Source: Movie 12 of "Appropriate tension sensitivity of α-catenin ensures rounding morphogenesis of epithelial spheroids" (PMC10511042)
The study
The authors use suspension cultures of human epithelial cells to test what the tension sensitivity of α-catenin, an actin-binding protein of adherens junctions, does in three-dimensional morphogenesis. R2/7 cells, an α-catenin-deficient subclone of the DLD-1 colorectal cancer line, stably express wild-type or mutant α-catenin.

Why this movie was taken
To follow pairs of preformed spheroids placed in contact. Small spheroids were grown for 24 h in V-bottomed microwells, then two were moved together into a non-adherent V-bottomed well and imaged live for 9 h. Three panels, left to right: WT (wild-type); L378P (hypersensitive mutant, strong vinculin binding); L344P (dull mutant, no vinculin binding). Greyscale images that look like transmitted light; no fluorescent marker is evident. The printed clock runs from 00:00 to 09:00 (h:min); 109 frames, so about 5 min apart if evenly spaced. Scale bar 50 µm.

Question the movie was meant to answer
How do the shape, spacing and contact region of two touching spheroids behave over 9 h, and does this depend on which α-catenin the cells express?

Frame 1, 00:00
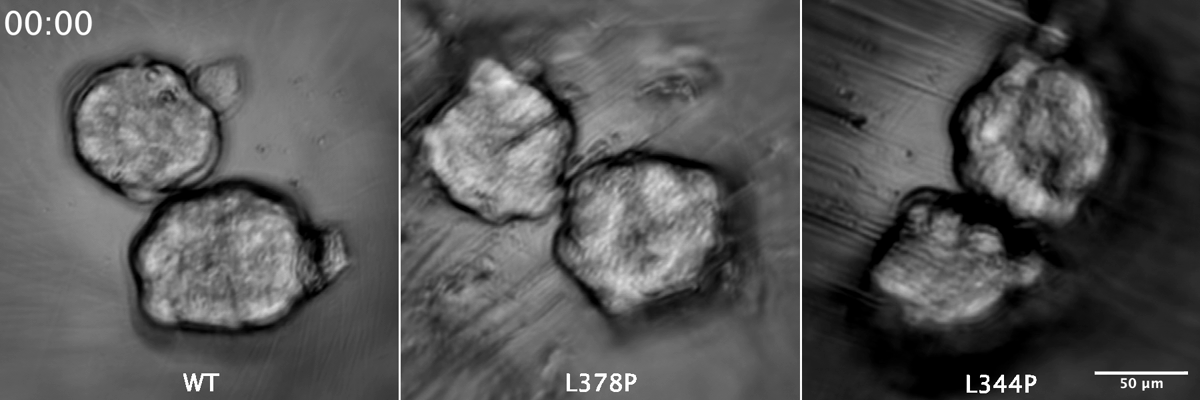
Each spheroid is a ball of epithelial cells held together by E-cadherin, whose cytoplasmic tail binds β-catenin and, through it, α-catenin, which grips actin filaments. In other work, actomyosin pull opens α-catenin's middle region and exposes a vinculin site; vinculin then adds further actin linkage, so junctions strengthen under load. Because R2/7 cells lack their own α-catenin, the introduced form sets this response: force-dependent in WT, vinculin binding favoured in L378P, and absent in L344P. When two such aggregates touch, new cadherin contacts can widen the interface while cortical tension tends to round the pair into one body. The experiment asks how tension sensing changes that balance.

At the start, all three pairs are still separate bodies, each spheroid roughly 70–90 µm across. The WT spheroids are compact with fairly smooth margins, so their cells already cohere well, and they meet over a short stretch with a deep cleft on either side. The L378P pair is similarly compact, somewhat angular, and meets at a narrow contact. The L344P spheroids have lumpier edges, with rounded cells bulging from the lower one toward its partner, perhaps reflecting weaker compaction. Dark shading hides their interface, so adhesion there cannot be judged yet.

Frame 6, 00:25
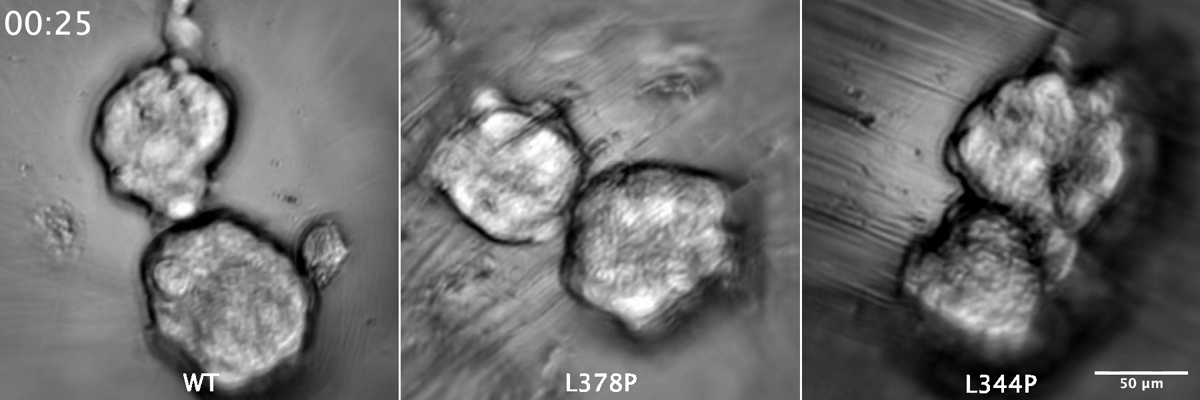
The spheroids are still settling and rolling against one another, and none of the pairs has begun to merge into one body. In WT, the lower spheroid turns abruptly between 00:10 and 00:15, bringing a rounded cell into view. This is faster than cell rearrangement would allow, so it is probably passive tumbling on a weak contact. A small outgrowth of the upper spheroid comes round to face its partner, and by 00:25 it narrows to a bridge between them. The short WT contact noted at the start may therefore have been partly overlap. The bridge could seed cadherin adhesion, but its strength is untested.

The L378P spheroids keep their narrow contact and deep clefts, so any new junctions have not yet widened the interface. The L344P pair draws closer and seems to overlap more, while its upper spheroid shows a deep groove between lobes. That could mean looser cohesion, or rotation exposing an already lobed side; shading still hides the junction.

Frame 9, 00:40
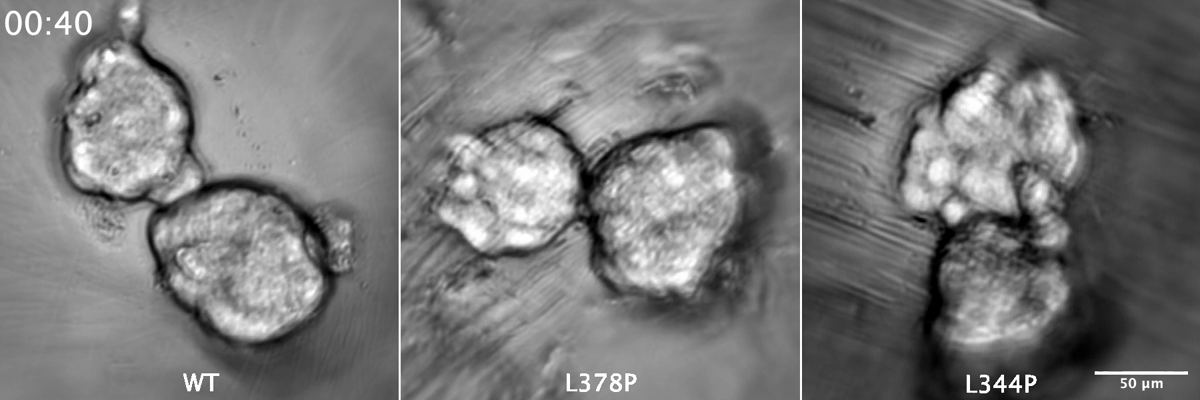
The pairs are now behaving as linked bodies, but none has begun to fuse. In WT, the pair swings abruptly between 00:25 and 00:30, too fast for cell rearrangement and so probably passive drift or rolling. The upper spheroid's outgrowth stays against its partner throughout, acting like a hinge. This suggests that early cadherin adhesion may already hold there, although the swing was not a measured pull. By 00:40 the outgrowth is a small wedge of cells, and deep clefts remain on both sides.

The L378P spheroids also pivot into a new alignment around their contact, which stays narrow, so a bias toward vinculin binding has not produced rapid spreading of the interface.

In L344P, rounded cells become distinct along the upper spheroid's lower edge, and others line the flank between the two bodies, perhaps bridging them. This lobed surface fits weak compaction without vinculin reinforcement, but turning and changing focus could also expose cells that were already loose.

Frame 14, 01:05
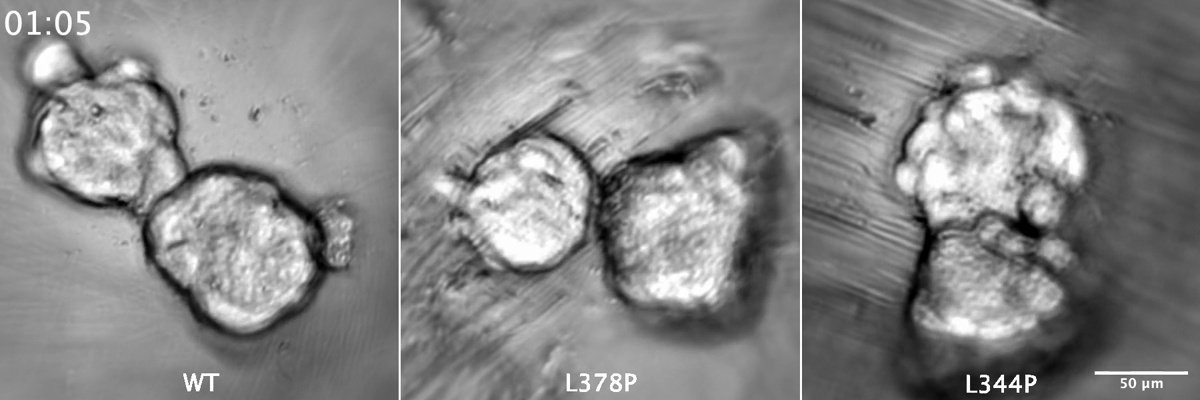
The pairs remain linked but unfused, and most of the change is still turning rather than spreading of the interface. In WT, the upper spheroid rotates while its wedge of cells stays against the partner, even as the wedge looks drawn out around 00:50 and then shorter and broader by 01:05. That persistence strengthens the case for cadherin adhesion there. The rounded cells that have stood out from its far pole since about 00:25 stay attached but unflattened, so they are probably only loosely held.

The L378P left spheroid shows a smoother, rounder margin toward its partner, whereas the right one becomes more angular after an abrupt shift between 00:45 and 00:50. Cortical contraction could contribute, but rotation alone could explain both. Their contact stays narrow.

In L344P, the groove in the upper spheroid fades, so its earlier lobed look partly reflected viewing angle or is being smoothed by cell rearrangement. Individual rounded cells still sit between the bodies and on their flank, consistent with poor incorporation at the boundary.

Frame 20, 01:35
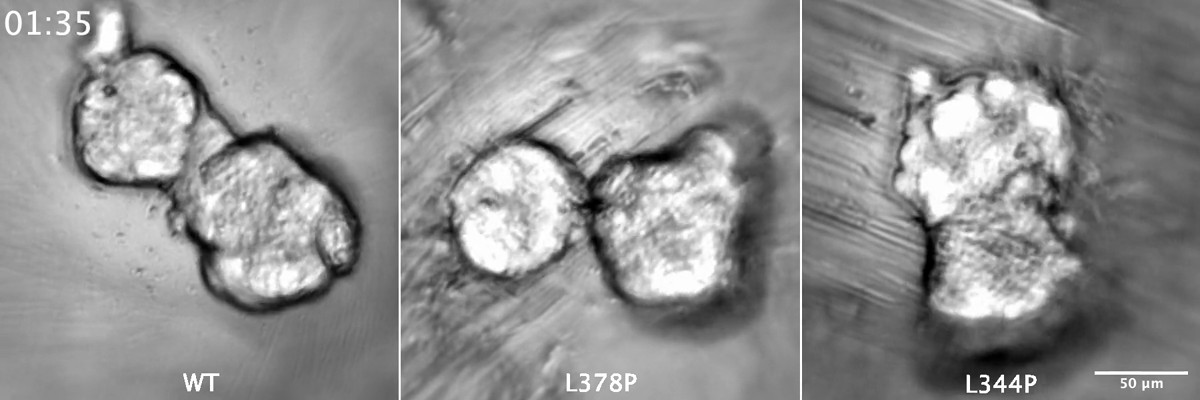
The WT pair is now making a broader junction, the first sign here of contact spreading rather than simple turning. The wedge of cells widens along the lower spheroid, from roughly 30 to 45 µm, and its free flank draws out straight. From about 01:25 part of the dark edge across the neck weakens, but an arc of the lower spheroid's margin remains. New cadherin contacts, coupled to actin by WT α-catenin, probably help these cells flatten against their partner, though rotation of the lower spheroid may exaggerate the change. Clefts persist, so this is attachment, not yet fusion.

The L378P spheroids stay joined only by a narrow neck, which looks slightly more drawn out by 01:35. The left body is rounder while the right's upper margin becomes more indented; high cortical tension could favour rounding over spreading, but this remains a guess.

In L344P, the rounded boundary cells lose their distinct outlines mainly between 01:10 and 01:15, perhaps too quickly for incorporation alone; turning or focus may contribute. The bodies meet across a broad waist, possibly partly overlap, while rounded cells still stud the upper spheroid, so loose surface cohesion does not appear to prevent close contact.

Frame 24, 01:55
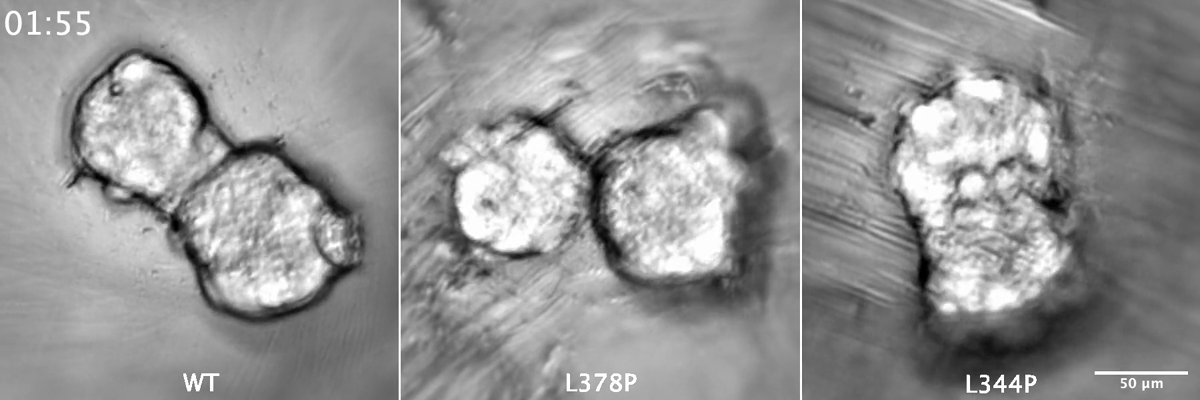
The WT pair is consolidating its junction. The bridging cells now form a broad neck, with the cleft on either side shallower, while the lower spheroid loses its notch and rounds up. The granular clump that has clung to its far side since the start stays distinct. Growing cadherin contact plus cortical tension would produce this. The protruding cells at the upper pole shrink from view as others appear on its flank, more likely by rolling than by being absorbed.

In L378P, the pinched neck gives way by 01:40–01:45 to a longer, closer apposition, so the earlier stretching did not continue. A dark margin still separates the bodies, so the contact may be widening without merging. The right spheroid rounds as its indentation flattens, whereas the left turns lumpier, its rounded peripheral cells probably exposed by rotation.

In L344P, the waist fills out toward a single column, but rounded cells reappear across it by 01:50. This favours turning or focus over incorporation for their earlier disappearance: the bodies meet broadly while boundary cells remain poorly flattened.

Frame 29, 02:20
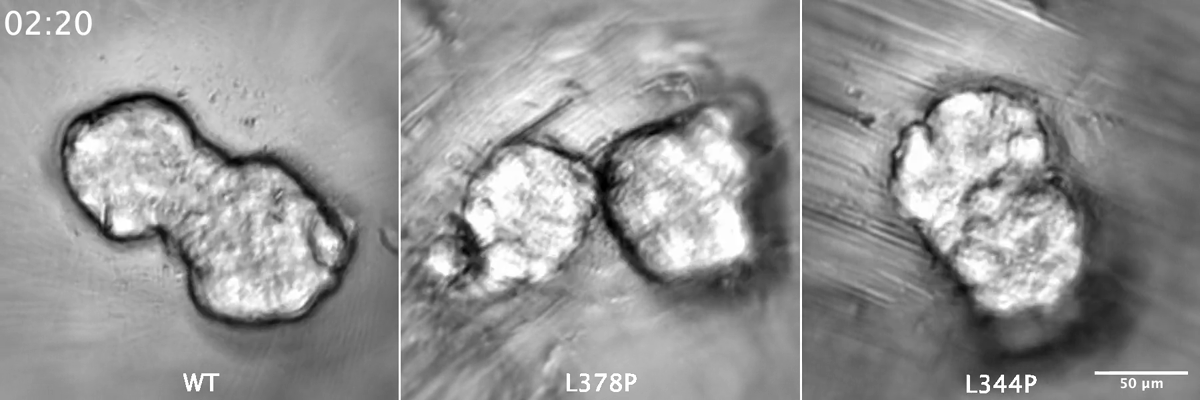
The WT pair now passes from attachment to early coalescence. The arc marking the lower spheroid's edge inside the neck persists until 02:10, then breaks up by 02:20, leaving similar tissue texture across a thick waist under one continuous outer margin. The bridging cells have probably replaced free surface with cadherin junctions, while cortical tension shallows the clefts. The upper body also turns abruptly around 02:05, so viewing angle may exaggerate the change.

The L378P bodies keep a dark margin between them, and by 02:20 they meet mainly at one shoulder, so the longer apposition at 01:55 did not lead to merging. The left body rounds by 02:05, while a clump of cells becomes distinct on its outer flank, either shed or rotated into view.

In L344P, the pair becomes shorter and more compact, but a curved boundary re-emerges around the lower body, suggesting close packing or overlap with the two bodies still distinct.

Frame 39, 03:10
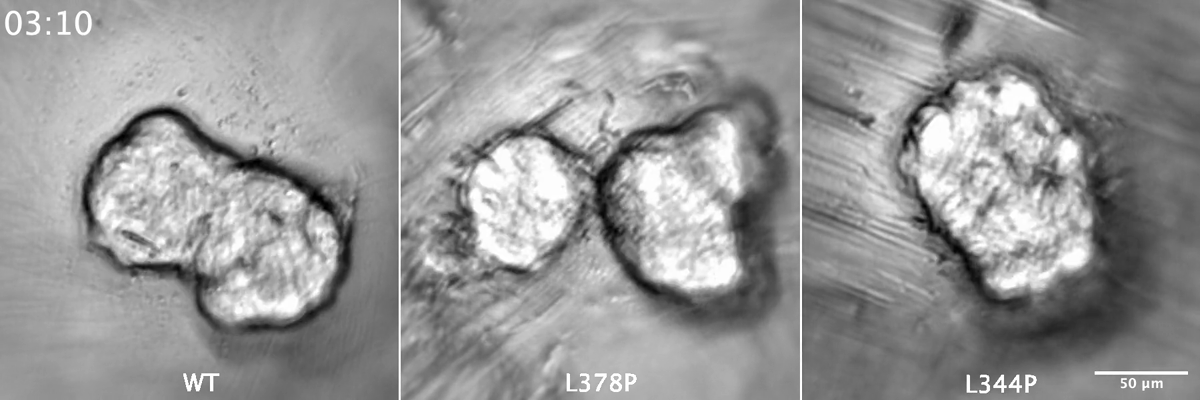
The WT pair is drawing together as a joined tissue: the bodies shorten end to end, by about a tenth, and the cleft on one flank opens into a shallow dip by 03:10. Growing cadherin contact and cortical tension would both pull that way. The opposite cleft stays a sharp notch, and a faint seam runs inward from it from about 02:45, so coalescence is uneven. The far-side clump swings outside the margin at 02:30–02:35, then back over the body, so it is probably loosely attached rather than part of the spheroid.

The L378P spheroids still touch at little more than a point. The left one becomes smoother and rounder, consistent with cohesion within each body outcompeting spreading between them, though rotation contributes.

In L344P, the boundary around the lower body fades after 02:30 and the waist fills, leaving one lumpy oval by 03:10. Weak vinculin linkage may let cells intermix more freely, but the bodies could also be overlapping in depth.

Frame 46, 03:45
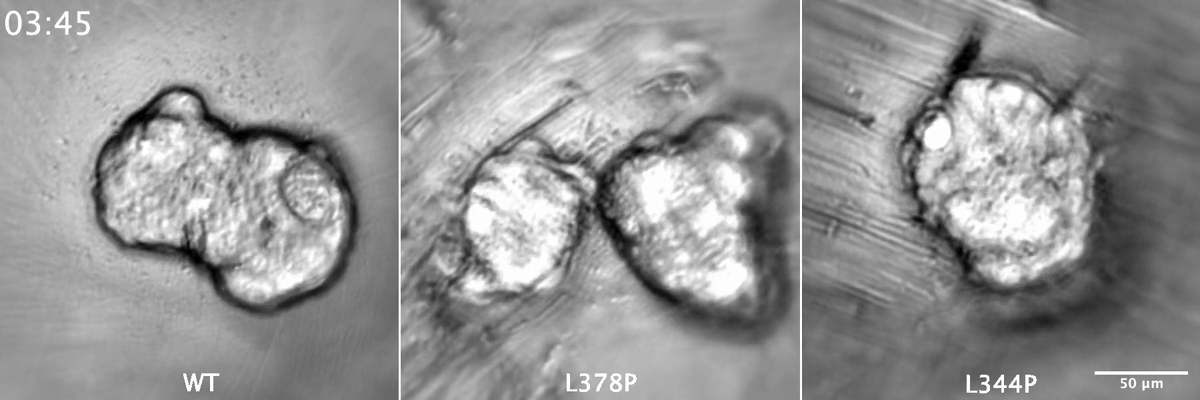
The WT pair stays coalesced across a thick waist, but it is mostly turning now rather than fusing further. The sharp notch shallows by 03:20, returns by 03:30 and softens again by 03:45, while the opposite dip deepens to an angle. Apparent cleft depth therefore depends partly on orientation, and the flattening I read at 03:10 was overstated. The far-side cap rolls onto the lower body's face as a rounded, granular clump with a complete outline, so it has stuck without being incorporated. A small bulge also becomes distinct at the upper pole.

The L378P bodies still touch at a narrow shoulder. A small projection from the left one reaches toward its partner from about 03:35, perhaps a tether, yet their facing margins stay separate.

L344P shortens from a lumpy oval to a nearly round body, mostly by 03:30. Cortical tension could round a merged aggregate this way, and weak vinculin linkage might ease rearrangement, but the pair could also be tilting end-on: a curved line persists near its lower edge.

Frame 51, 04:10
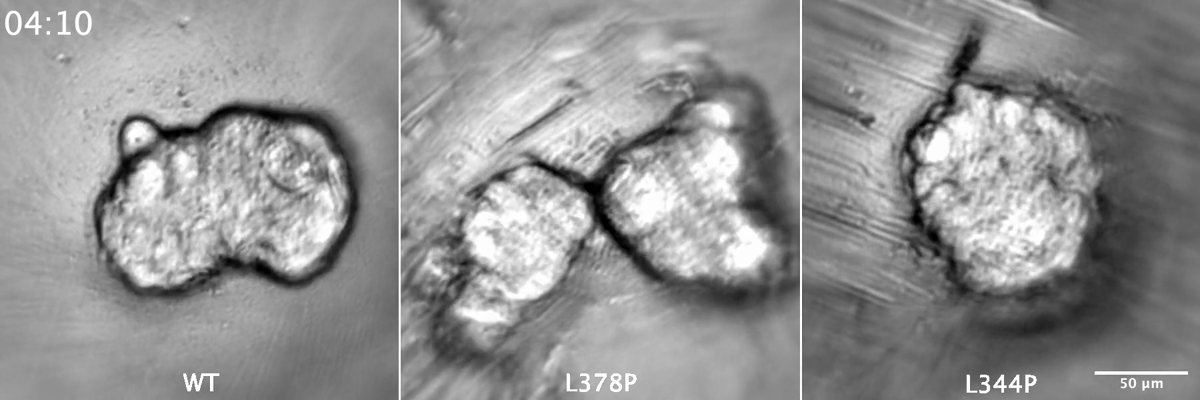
The WT pair now holds together and turns as one tissue: both bodies rotate in step without hinging at the waist. The lower notch opens into a smoother dip by 04:10, which growing cadherin contact would favour, although rotation also changes the view. The short dark lines at that notch say little about closure: they swing out beyond the margin at 04:00–04:05 and are probably rod-like debris stuck to the surface. The clump on the right body keeps only part of its outline, perhaps through early spreading onto its host or a shift in focus. The polar bulge narrows at its base into a rounded cell, mainly after 03:55, suggesting poor adhesion or extrusion.

The L378P left body lengthens away from its partner as a granular clump lines up at its far end, probably by tilting. Its projection merges into a shoulder that still meets the partner at a point, so contact persists without spreading.

L344P stays nearly round, and the curved line near its lower edge fades. This favours coalescence somewhat, but end-on overlap remains possible.

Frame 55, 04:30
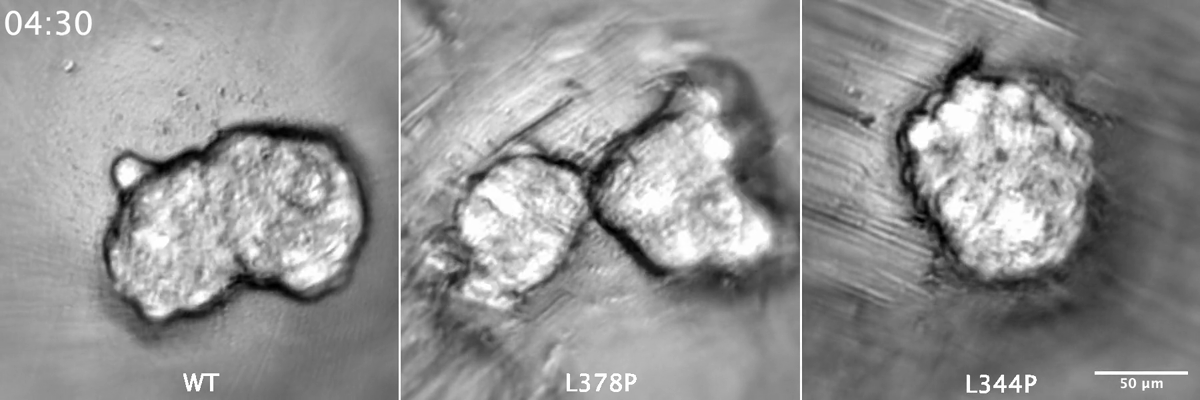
The WT pair holds its joined shape while turning a little further, with both bodies still moving in step, so the junction bears this motion without visible hinging. The lower dip sharpens into an angle again by 04:25–04:30, so its smoothness at 04:10 depended largely on viewing angle. The short dark lines at its apex are probably the same surface debris and do not report an open seam. The clump on the right body keeps a curved border, giving little support for spreading onto its host. The polar cell stays rounded on its narrow base, neither shed nor reabsorbed.

The L378P left body becomes shorter and rounder, mostly by 04:20, fast enough to favour tilting, though cortical tension may help. Its contact remains narrow, under 20 µm, so the pair persists as two cohesive bodies.

L344P stays a single rounded mass, but rounded cells stand out more along its upper rim from 04:20. The aggregate probably coheres overall while its surface cells remain poorly flattened; end-on overlap is still not excluded.

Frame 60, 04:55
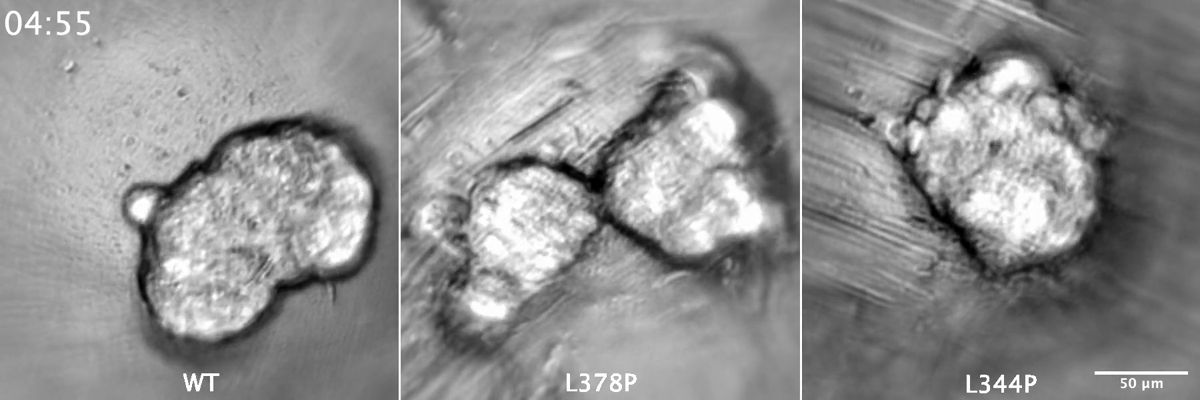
The WT pair still behaves as one joined tissue, swinging mainly between 04:45 and 04:50 without bending at the waist. The left body's angular lower margin becomes smoothly rounded by 04:50, which cortical tension could produce, though the swing also changes the view. A faint seam crosses the waist around 04:35–04:40 and is harder to follow by 04:55, so complete closure remains unproven. The polar cell stays rounded and attached.

The L378P bodies keep their narrow contact. The left one lengthens again, with rounded cells becoming distinct on its outer flank and far end. Its earlier rounding at 04:20 was therefore probably tilting, and some peripheral cells remain poorly incorporated.

In L344P, small rounded cells increasingly protrude from the upper flanks from about 04:40, while the lower margin becomes straighter and more tapered by 04:55. Weak surface cohesion fits this, but turning may expose them. A curved border around the lower region shows again around 04:40–04:50, weakening the case for full coalescence I made at 04:10.

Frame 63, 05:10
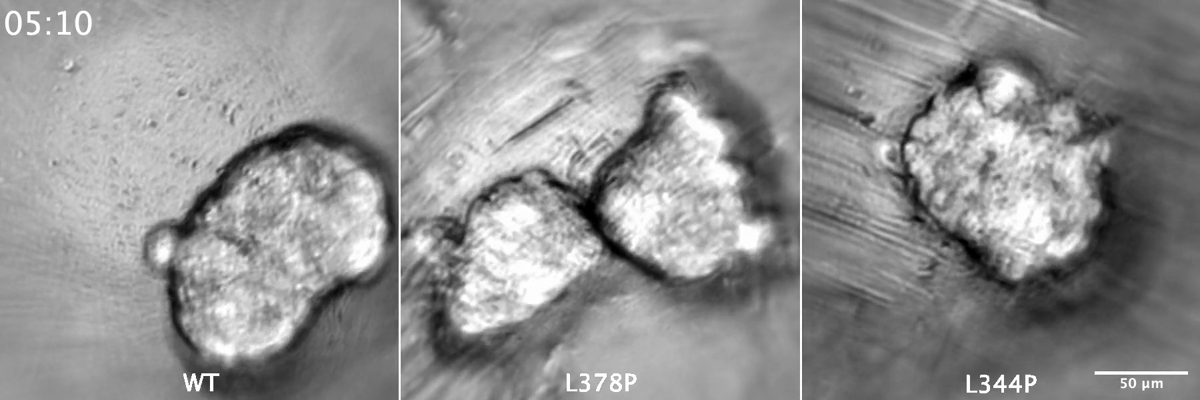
The WT pair keeps its joined shape and moves as a unit: it barely changes until 05:05, then shifts and turns by 05:10 with the polar cell still attached. The waist looks smoother on both flanks afterwards, which cadherin contact and cortical tension would favour, but the step is fast enough to be mostly a new viewing angle. The short line over the waist at 05:00–05:05 lies differently from the lines seen there at 04:50–04:55, so it is probably surface debris rather than a gap between the bodies.

The L378P bodies roll against each other, and by 05:05 the left one lies along more of its partner's face. A thick dark margin still divides them, so this is closer apposition without evident merging, as at 01:55. The right body's outer cleft and the left body's distinct end clump both disappear by 05:05, probably through turning rather than incorporation.

L344P stays one mass. Its tapered lower margin rounds and the inner border fades again, while its rim remains lumpy; rearrangement and tilting both remain possible.

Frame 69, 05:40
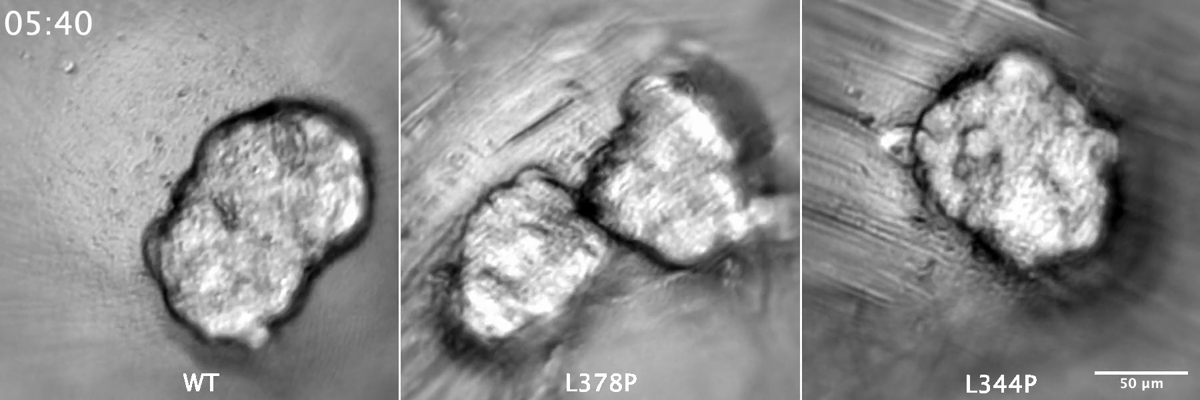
The WT pair continues to consolidate as one tissue. Its polar cell, rounded and protruding at 05:10, sinks step by step into a low bulge by 05:40. Such a gradual change with only modest turning fits cadherin adhesion spreading it onto its host, although rolling out of profile is not excluded. It also weakens my earlier suggestion of extrusion. A seam sharpens at 05:15–05:20, running in from one flank about a quarter of the way across, then leaves a short dark patch near the waist. The bodies may be sealing from that edge inward, but rod-like debris has ridden over this part of the surface, so the patch alone does not show an open gap. A small new bump persists at the lower pole.

The L378P left body becomes shorter and rounder, mainly by 05:40, probably through tilting, while the dark margin between the bodies remains. Contact still has not become coalescence.

L344P remains one lumpy mass without a clear inner border. Rounded cells become distinct on its face by 05:35–05:40, and one still protrudes from its flank, consistent with overall cohesion but poor surface flattening.

